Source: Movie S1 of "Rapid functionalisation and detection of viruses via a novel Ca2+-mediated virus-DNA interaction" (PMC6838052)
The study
The authors mix intact virus particles with calcium chloride and short, non-specific DNA carrying a fluorescent dye, and test whether this can be used to label and detect viruses by single-particle tracking in solution.

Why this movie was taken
It is the basic example recording of the assay. Formaldehyde-inactivated influenza virus, strain A/Puerto Rico/8/1934 (H1N1), at 5.25 × 10^6 PFU/mL was added to 0.65 M CaCl2 and 1 nM single-stranded DNA labelled with the red dye Atto647N, then put at once in a well on a glass slide. There are no cells. The greyscale signal is Atto647N fluorescence, so it reports where the DNA is; the virus itself carries no other marker. Single panel, wide-field microscope with oblique (variable-angle) laser illumination, focused about 3–15 µm above the glass; the focal plane is about 700 nm thick. 500 frames at 30 Hz, about 17 s, constant laser intensity. Scale bar (white, lower left) 10 µm.

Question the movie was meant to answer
What does the DNA fluorescence look like in this mixture, and how does any visible signal move over time?

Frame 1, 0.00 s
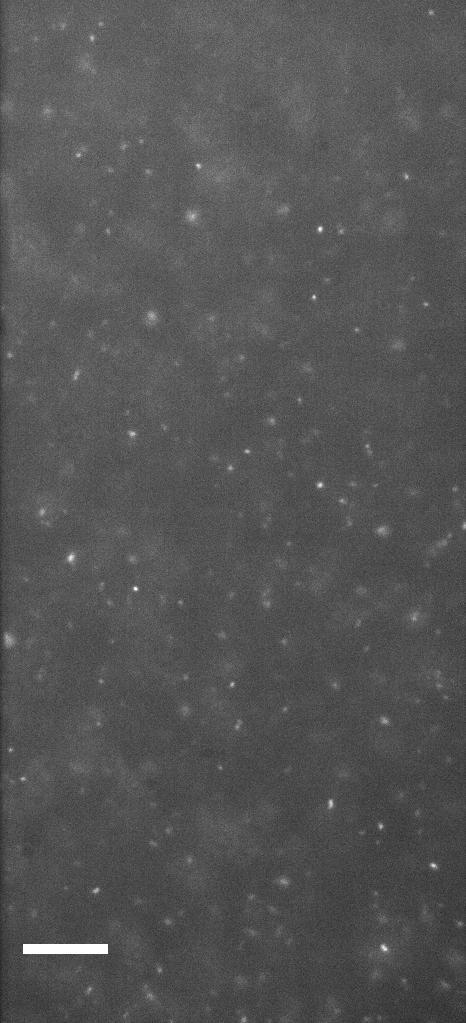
The system is a cell-free suspension of inactivated influenza virions, calcium ions and short dye-labelled DNA. Influenza A/PR/8 particles are known to be roughly 100 nm across, with a lipid envelope studded with haemagglutinin and neuraminidase. Both envelope and DNA carry negative charge, so they should repel each other. Calcium probably bridges DNA phosphates to the polar heads of viral lipids, as later work from this field proposes (PMC9836350), gathering several DNAs on one particle without sequence recognition. Formaldehyde has cross-linked the virions, so any motion should be passive diffusion, slower than that of free DNA.

Already in this first frame, DNA is concentrated on discrete objects: well over a hundred compact spots stand above a diffuse haze. The haze probably combines free DNA, which moves too fast to resolve in one exposure, with out-of-focus fluorescence. Sharp spots lie near the focal plane and broad, dim ones above or below it, so the objects are spread through depth. A few elongated or paired spots could be particles moving during the exposure, or small clusters.

The virus has no marker of its own, and spots far outnumber the infectious units expected in this volume (well under one in focus). Non-infectious virions could account for some; calcium–DNA aggregates or stock debris remain possible. The following frames will test whether these objects diffuse freely.

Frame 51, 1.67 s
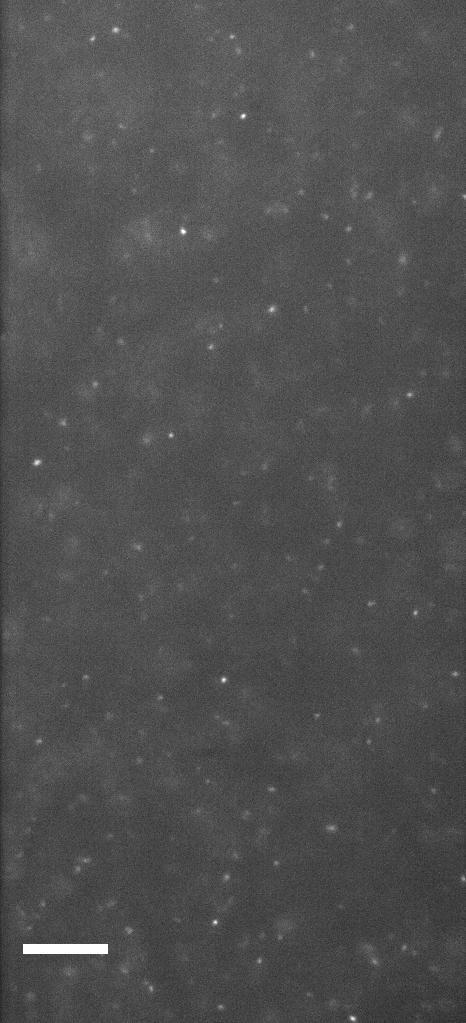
The DNA-carrying particles are loose in solution and wandering, so in 1.67 s almost the whole arrangement of spots has been replaced. This supports the expected Brownian motion, although the steps are short. Most carriers that can be followed move only about 0.2–0.5 µm between exposures, near 1–2 µm²/s, against about 4 µm²/s for a 100 nm sphere in water. Even so, they should cross the 700 nm focal plane within a few tenths of a second. Turnover therefore probably reflects particles drifting in and out of focus, more than DNA binding or falling off.

The population is also fading: compact spots fall from about 190 to 160 per frame and the haze dims. At constant laser power this is probably bleaching of Atto647N, which pushes dim carriers below visibility.

One bright particle, elongated at first, stays traceable for about half a second, shifting roughly a micrometre per 0.3 s. A dimmer spot appears briefly beside it, but nothing shows that they joined. Average drift is below about 0.3 µm/s, which argues against strong flow.

Free short DNA should blur within one exposure, so the compact spots must be slower carriers. Virions fit, but calcium–DNA aggregates of similar size would look the same.

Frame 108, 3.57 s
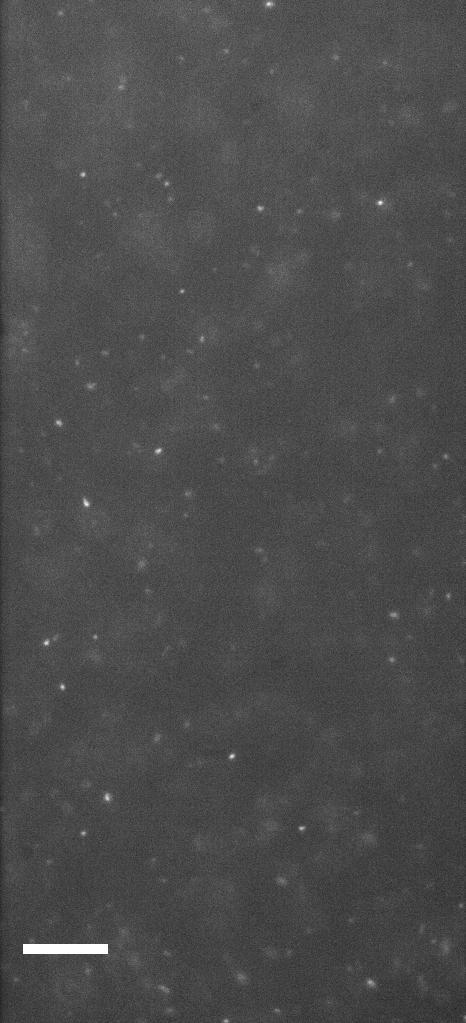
The DNA-carrying particles keep diffusing while their signal fades. Almost all the spots have been replaced since 1.67 s, and their number has dropped again, from about 160 to 120 per frame, with a dimmer haze. Bleaching is the likeliest cause. No build-up of labelled particles appears, so DNA loading probably happened largely before recording began.

One unusually bright particle comes sharply into focus by 2.93 s and remains until 3.57 s, changing direction often. Followed through every exposure, it diffuses at only about 0.4 µm²/s over this stretch, some tenfold below the value for a 100 nm sphere. So short a run cannot fix its size, and slow particles are the easiest to follow, but its brightness and slowness together suggest a larger carrier, perhaps several virions or a calcium–DNA aggregate. Its elongated outline at 3.57 s is more likely motion during exposure than a fixed shape, because elongated spots here tend to point along their direction of travel and rarely stay elongated.

Nearby spots also wander in changing directions with no common drift, which again favours diffusion over flow. No binding, release or merging is resolved.

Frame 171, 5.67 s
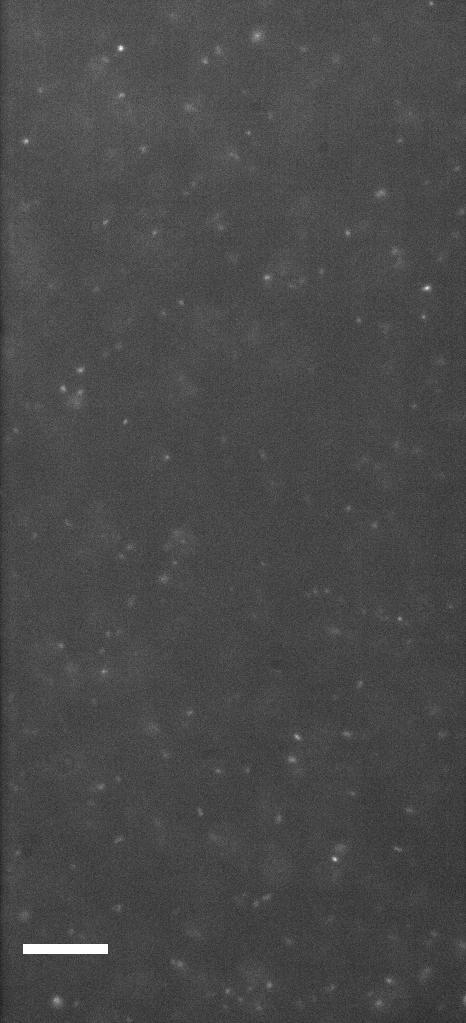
The DNA-carrying particles are still diffusing, and nearly all the spots have been replaced again. The fading has slowed but continues: compact spots fall from about 120 to 110 per frame, the brightest ones become fewer and the haze dims further. Individual bright carriers still come and go, but a decline of spots and haze together points to bleaching more than to chance exchange.

Two bright carriers, about 9 µm apart in the upper part of the field, can be followed without a break. One is sharp at 4.07 s, dims, is compact again at 5.07 s and stays within a few micrometres. The other fades at about 3.97 s and is compact by 4.50 s. Each probably kept its DNA while wandering out of the focal plane and back, which supports defocus over release as the cause of these brief fades. Both diffuse at roughly 0.9–1 µm²/s, about fourfold below the value for a 100 nm sphere in water. They are probably larger carriers, such as virion clusters or calcium–DNA aggregates, although following particles for this long favours slow ones. Fainter neighbours leave the focal plane sooner, so a faster, virion-sized fraction could be under-represented.

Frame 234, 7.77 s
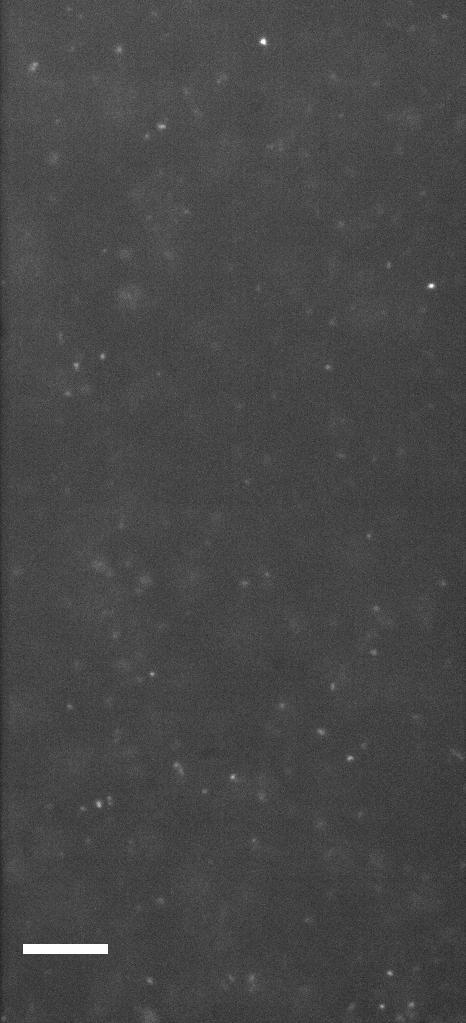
The suspension contains DNA carriers of mixed mobility, and the bright, slow ones now linger longest. Two bright particles, one near the upper edge and one near the side, sit within about 1 µm of their positions 2.1 s ago. Each blurs into a faint disk in between and becomes sharp again, so if each is a single particle, it kept its DNA while moving through the focal plane, supporting defocus over release. Frame to frame, both diffuse at about 1 µm²/s, which would usually carry them nearly 3 µm in this time. Their small net displacement is therefore partly chance return, and they are about fourfold slower than a 100 nm sphere.

These are probably virion clusters or calcium–DNA aggregates; attachment to the glass is unlikely because the focus lies micrometres above it. Most other particles cannot be matched over 2 s, but the trackable ones also take short steps, mostly near 1–2 µm²/s. Turnover thus reflects the thin focal plane as much as fast movement. Spots continue to decline slowly, to fewer than 100 per frame, as the haze dims. No joining or gradual DNA loading is resolved.

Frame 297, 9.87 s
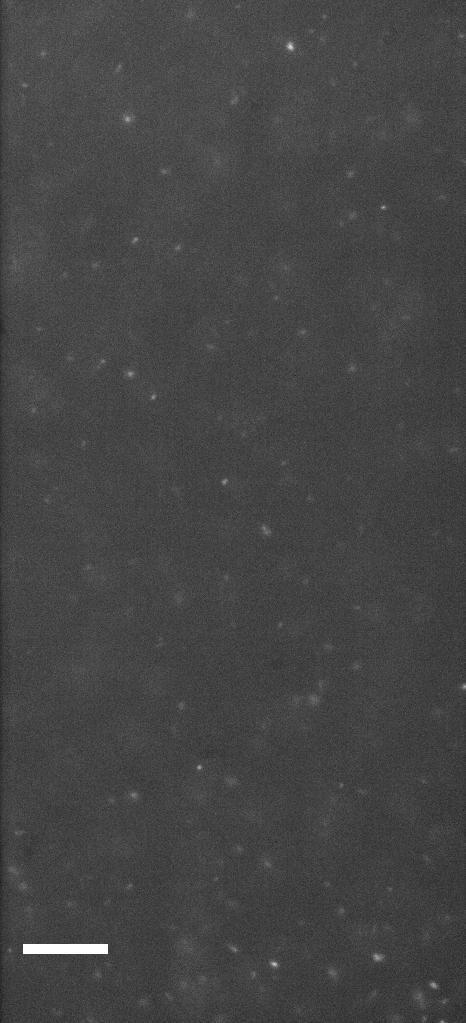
The suspension remains in passive diffusion, and one slow DNA carrier can now be followed well enough for a rough estimate. The bright particle near the upper edge stays sharp until 9.17 s, blurs at 9.53 s and is compact again at 9.87 s, ending about 3.3 µm from where it began. Its steps of roughly 0.3–1.3 µm per 0.35 s change direction, giving a diffusion coefficient of about 0.7 µm²/s. That is some sixfold below the value for a 100 nm sphere and suggests a carrier several hundred nanometres across, probably a virion cluster or calcium–DNA aggregate. Its return to full brightness suggests that it kept its DNA.

The bright side particle shifts about 3 µm and blurs by 8.47 s, then can no longer be identified with confidence. It moved no more than its diffusion coefficient of about 1 µm²/s predicts, so nothing had been holding it in place.

Most other spots still turn over, with no common drift or resolved joining. Their number slips from about 95 to 85 per frame and the haze dims a little more, so slow bleaching of the population probably continues behind the individual fades.

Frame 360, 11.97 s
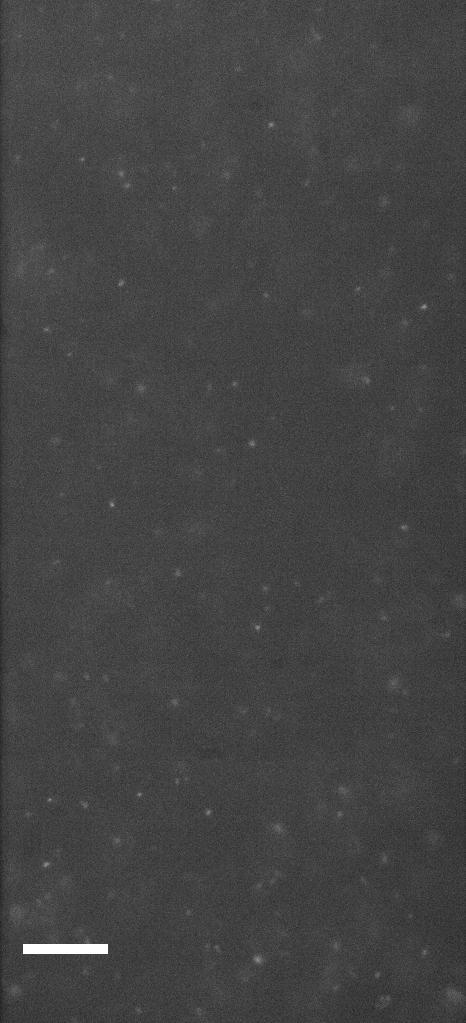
The suspension keeps exchanging carriers through the focal plane by diffusion, and even the slow ones stay only briefly. The bright upper-edge particle used for the size estimate can no longer be identified by 10.20 s. A carrier with its estimated diffusion coefficient would move about 0.7 µm along the optical axis in 0.33 s, about the thickness of the focal plane, so drifting out of focus is enough to explain this, though DNA release cannot be excluded.

Another carrier, in the upper right part of the field, is sharp at 10.57 s, seems to blur at 10.93 s, and is compact again by 11.27 s. It stays within about 1 µm until 11.60 s, and may then shift about 2 µm. If it is one particle, it is again probably larger than a virion and kept its DNA.

The brightest spots are now scarce, averaging about four per frame against six at 9.87 s and more than twenty at the start, while all spots fall from about 85 to 75. Intense ones near the lower right corner appeared at 10.57 s, so exchange still brings in bright carriers, but the steady trend fits continued bleaching. No build-up or joining is resolved.

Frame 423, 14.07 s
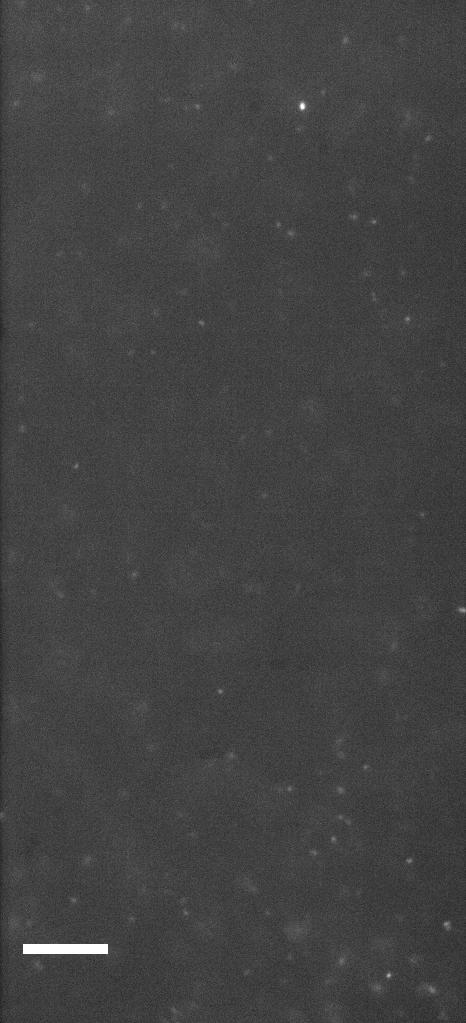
Diffusion carries one unusually bright DNA-loaded carrier out of the focal plane and back. Near the upper edge it is compact at 12.27 s, blurs by 12.33 s, is only a faint patch through 13.00 s, and returns as a sharp spot at 13.37 s; it dims twice and is brightest at 14.07 s. It can be followed throughout, and since it was already intense before it faded, refocusing explains the brightening without any DNA gain.

Its short steps give roughly 1 µm²/s; longer intervals give up to about 1.7 because it made one long run in the last half second. It is more mobile than the earlier upper-edge carrier at 0.7 µm²/s, yet as bright, so DNA brightness need not track size closely. It may be a small virion cluster or aggregate. These size comparisons assume water; 0.65 M CaCl₂ should be somewhat more viscous, making the estimates slightly too large.

Across the suspension the number of spots falls only slightly, from about 75 to 70 per frame, under half the starting value. One bright carrier this late does not argue against bleaching, because it may have spent most of its time in weaker light. Nearly all other spots turn over, with no shared drift or resolved joining.

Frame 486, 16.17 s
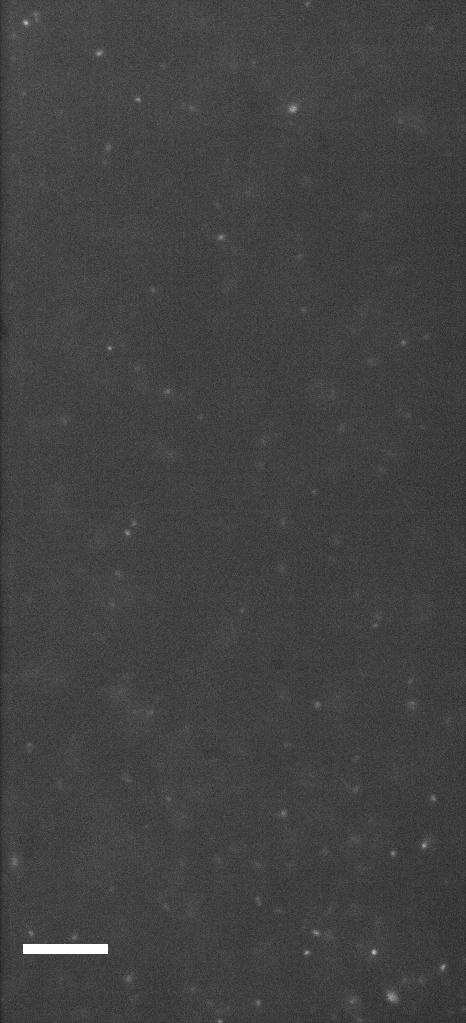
The bright carrier near the upper edge keeps its DNA while diffusing back and forth through the focal plane. It blurs by 14.40 s, is compact and intense from about 14.50 to 15.70 s with brief dips, almost vanishes near 15.90 s and is sharper again at 16.17 s. It doubles back, ending only about 1 µm from its start. Repeated recovery is difficult to explain by DNA release and favours defocus.

Its frame-to-frame steps give about 1.0 µm²/s. That suggests a carrier roughly 350–450 nm across, more likely a virion cluster or calcium–DNA aggregate than a single virion.

Most other carriers still turn over, without common drift, build-up or resolved joining. The decline has almost levelled off, at about 67 spots per frame, and it has been uneven. The upper and middle parts of the field have lost roughly seven in ten of their first spots, the lower right corner only about a quarter, and the haze dimmed most where it was brightest. This fits bleaching under uneven light, with spared carriers where the light is weaker, and explains why bright spots recur toward the lower right corner.

Without a viral marker or a virus-free control, this movie shows slow, mobile DNA carriers but cannot prove they are virions.

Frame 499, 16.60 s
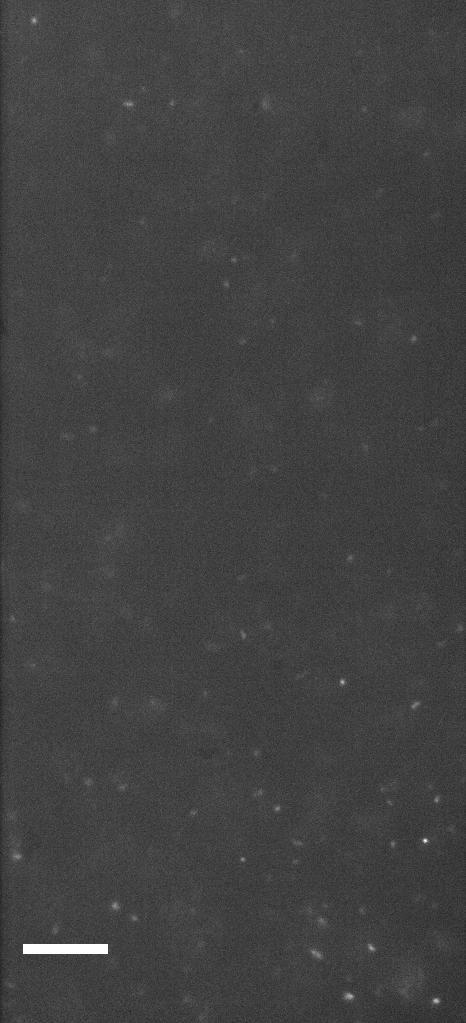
Diffusion carries one bright DNA carrier near the lower right corner out of focus. Its compact spot at 16.17 s spreads by 16.23 s into a faint disk that persists to 16.60 s. Release would remove the source, so this is the clearest sign yet that fading of single spots means defocus.

Two carriers meet nearby. One stays within about 0.8 µm for the whole 0.43 s, while a fainter one approaches from about 1.5 µm away between 16.37 and 16.53 s. At 16.57 s their spots touch, and at 16.60 s they form one tilted, elongated outline. This could be the start of calcium- or DNA-mediated joining, but carriers at different depths passing over one another would look the same, and the movie ends too soon to tell. The stationary carrier also looked elongated in two earlier exposures, so a two-part cluster remains possible. A second carrier beside it stretches mainly along its own path, as expected for motion during exposure.

The bright upper carrier shifts about 3 µm, mostly one way, brightening to 16.30 s before it blurs into a faint patch. Measured average drift is not distinguishable from zero, so this is probably a chance run, too short to size the particle.

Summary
Virions, calcium ions and dye-labelled DNA form a cell-free mixture in which calcium probably bridges negatively charged DNA to particle surfaces. DNA is already concentrated on well over a hundred mobile carriers at 0.00 s, so most loading probably preceded recording. The carriers wander without common direction, as expected for Brownian motion. Most of those that can be followed diffuse at roughly 0.8–2 µm²/s, slower than the 4 µm²/s or so expected for a 100 nm sphere in water. They are therefore probably larger than single virions, although long tracks favour slow particles and a faster fraction could be missed. Carriers near the upper edge, followed until about 10 s and from 11.8 to 16.6 s, blur and sharpen repeatedly, and at 16.17–16.60 s one near the lower right corner spreads into a faint disk, so brief fading of single spots means defocus more than DNA release.

The suspension also fades as a whole. Compact spots fall from about 190 per frame to 84 at 9.87 s and 67 at the end, fastest in the first 4 s, and the haze dims with them. The loss is greatest where the haze was brightest and least at the lower right corner, so bleaching is the likeliest cause. No joining is established; one close encounter occurs in the last 0.2 s.

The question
The movie answers the question clearly as asked. DNA fluorescence appears as compact bright spots, with blurred disks and haze from material out of focus or unresolved; 0.00 s shows this best. The spots move independently in changing directions and pass through the focal plane. The consecutive frames from 16.17 to 16.60 s show short steps and defocus, while 3.57, 9.87 and 14.07 s show turnover. Overall signal falls with time.

The movie only partly supports virus detection. Compact, mobile carriers fit DNA-coated virions, but no viral marker or virus-free control excludes calcium–DNA aggregates. In later work with cation-labelled virus on a surface, virus-free samples also gave some two-dye spots, about sixfold fewer than with virus (PMC9836350).

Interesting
First, DNA carriers greatly outnumber expected infectious units. The focal volume should hold only about 0.02 PFU, yet some 190 spots appear, several thousand times more. Viral particle-to-PFU ratios of 10 or 100 are common (PMC8877645), so non-infectious virions of an ordinary stock may not be enough; a poorer stock, debris, calcium–DNA aggregates or a deeper detection volume could fill the gap. The excess is certain; its cause is not. Virus-free and mock-stock controls, particle counts and antibody co-labelling would test it.

Second, the carriers are slow and differ in mobility. Calcium or DNA may bridge virions into clusters, and two carriers come into contact near the lower right corner at 16.57–16.60 s, though overlap in depth would look the same. Most elongated spots point along their direction of travel, so they are probably motion during exposure, not fixed shape. I am fairly sure of the slow, mixed mobility, less of the clustering. Calibration beads in the same CaCl₂, calcium titration and electron microscopy would test this.

Third, haze and spot number fall unevenly while some carriers stay bright. Bleaching under uneven light, with less-exposed carriers diffusing in from the edges or from other depths, explains the pattern. Adsorption to glass or slow aggregation would not obviously follow the brightness of the haze. I am sure of the decline and fairly sure of its cause. Varying laser power, or pausing illumination to look for recovery, would separate these.

